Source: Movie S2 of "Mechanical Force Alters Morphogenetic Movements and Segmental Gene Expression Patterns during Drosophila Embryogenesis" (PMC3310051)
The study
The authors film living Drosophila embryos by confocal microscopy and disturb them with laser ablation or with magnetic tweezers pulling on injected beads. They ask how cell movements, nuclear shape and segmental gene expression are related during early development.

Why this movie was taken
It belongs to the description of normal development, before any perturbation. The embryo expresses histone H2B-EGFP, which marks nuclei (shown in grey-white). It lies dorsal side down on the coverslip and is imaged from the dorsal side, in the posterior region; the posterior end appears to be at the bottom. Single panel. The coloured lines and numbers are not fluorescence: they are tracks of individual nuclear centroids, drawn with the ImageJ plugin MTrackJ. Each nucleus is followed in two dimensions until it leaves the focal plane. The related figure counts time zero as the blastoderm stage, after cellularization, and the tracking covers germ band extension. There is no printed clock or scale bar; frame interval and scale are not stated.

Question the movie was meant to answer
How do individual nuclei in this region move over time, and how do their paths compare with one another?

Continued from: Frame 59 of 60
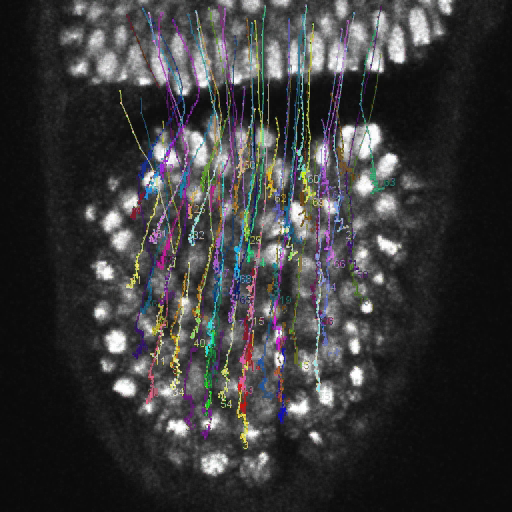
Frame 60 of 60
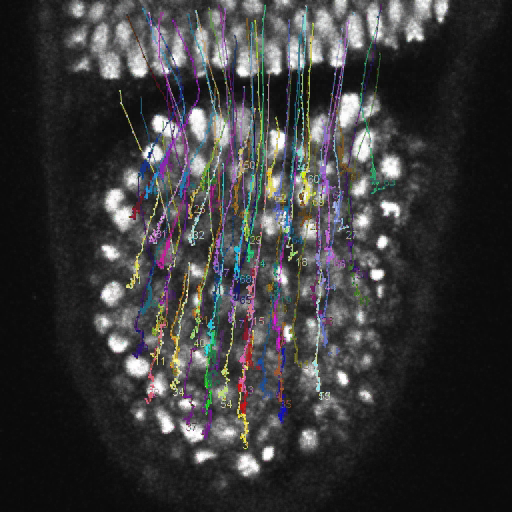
The dorsal flow continues to the end of the movie, now as a slower approach of two epithelial edges. The advancing front moves just over one nuclear diameter, the palisade ahead only about half to two-thirds, so the gap narrows again. Several front nuclei are now elongated along the axis, perhaps because cells tilt over this lip as well. The midline still lags and no pole cells reappear, so their enclosure in a midgut pocket remains an inference.

Behind the front, irregular, very bright chromatin persists, including a C-shaped profile on one flank and bars near the pole. This favours ongoing mitosis, though no division is followed.

No track lengthens. Together the paths show tangled early rocking, then nearly parallel anterior flow with position-dependent inward and outward bends, as expected for cells carried in a connected sheet. Path length partly reflects how long each nucleus stayed in focus, so short tracks do not mean slow cells.

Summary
Dorsal posterior cells form a connected epithelium that appears to be carried by forces largely outside the view. In other work these come from ventrolateral germ band cells exchanging neighbours and from posterior midgut invagination. No clock is given, so times are frame numbers.

In frames 1–18 the whole sheet sways to and fro about every five frames, dying down as it creeps forward. It then slips back a little while turning about a degree in its plane (21–29), for a net gain of under two nuclear diameters by 33. Forward flow builds from about 30. Between 41 and 46 the rear stops while the front continues, so the sheet stretches and rear nuclei lengthen. From 46 everything moves and accelerates, and the sheet shortens toward its rear edge. From about 44, tissue ahead of the tracks also deforms out of the plane.

Probable pole cells arrive around the posterior tip at 49 and sweep forward at two to three diameters per frame on the presumed midgut plate. They disappear by 57, consistent with enclosure in a midgut pocket. By 60 two epithelial edges face each other, one a palisade of long nuclei. The paper's whole-embryo movie supports this reading: at 49 minutes it shows a dark opening with such a palisade in front, a midline seam behind and mitotic figures on both sides. It suggests very roughly a minute per frame here.

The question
Partly answered. Nuclei first make tangled, reversible movements (1–29), then long, nearly parallel anterior runs (30–54). Neighbours follow similar paths, without clear intercalation, as expected for cells carried in a sheet. Paths also depend on position: midline tracks stay fairly straight, while flank tracks lean inward, more on one side, then bend outward from about 48. Speed also varies along the axis, with the middle fastest at 36–39, the front at 42–46 and the rear after 48.

Absolute speeds are unknown without a scale or interval, curvature distorts paths, and tracks end when nuclei leave focus. Few tracks lengthen after 57, and the pole cells and posterior plate are untracked. The movie does not identify the driving force.

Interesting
1. The early sway is coherent, widest anteriorly and slightly earlier there (frames 1–18), while the envelope stays put. Yolk or cytoplasmic flow is my guess. The rhythm is clear; its cause is not. The later slip (21–29) is largely a small turn, so it is weak evidence for elastic recoil. Imaging yolk and membranes together, or laser cuts, would test both.

2. Flank nuclei turn outward at different positions but at roughly similar times (about 47–51), so their paths cross. This follows the rear's stall and stretching. The flow may switch from convergence to spreading when the midgut region begins to move dorsally. I am moderately sure, since roll or curvature could contribute. Light-sheet tracking in three dimensions, and embryos lacking midgut invagination (*fog* or *torso* pathway mutants), would test this.

3. Bright bars, lobes and a C-shaped profile appear near the pole from frames 56–60, while the palisade nuclei ahead stay smooth. Mitosis may begin regionally during tissue movement, as in known mitotic domains. I am fairly confident of condensation, less so of the pattern. Phospho-histone H3 staining, faster volumetric imaging and *string* mutants could test timing and whether division affects the flow.

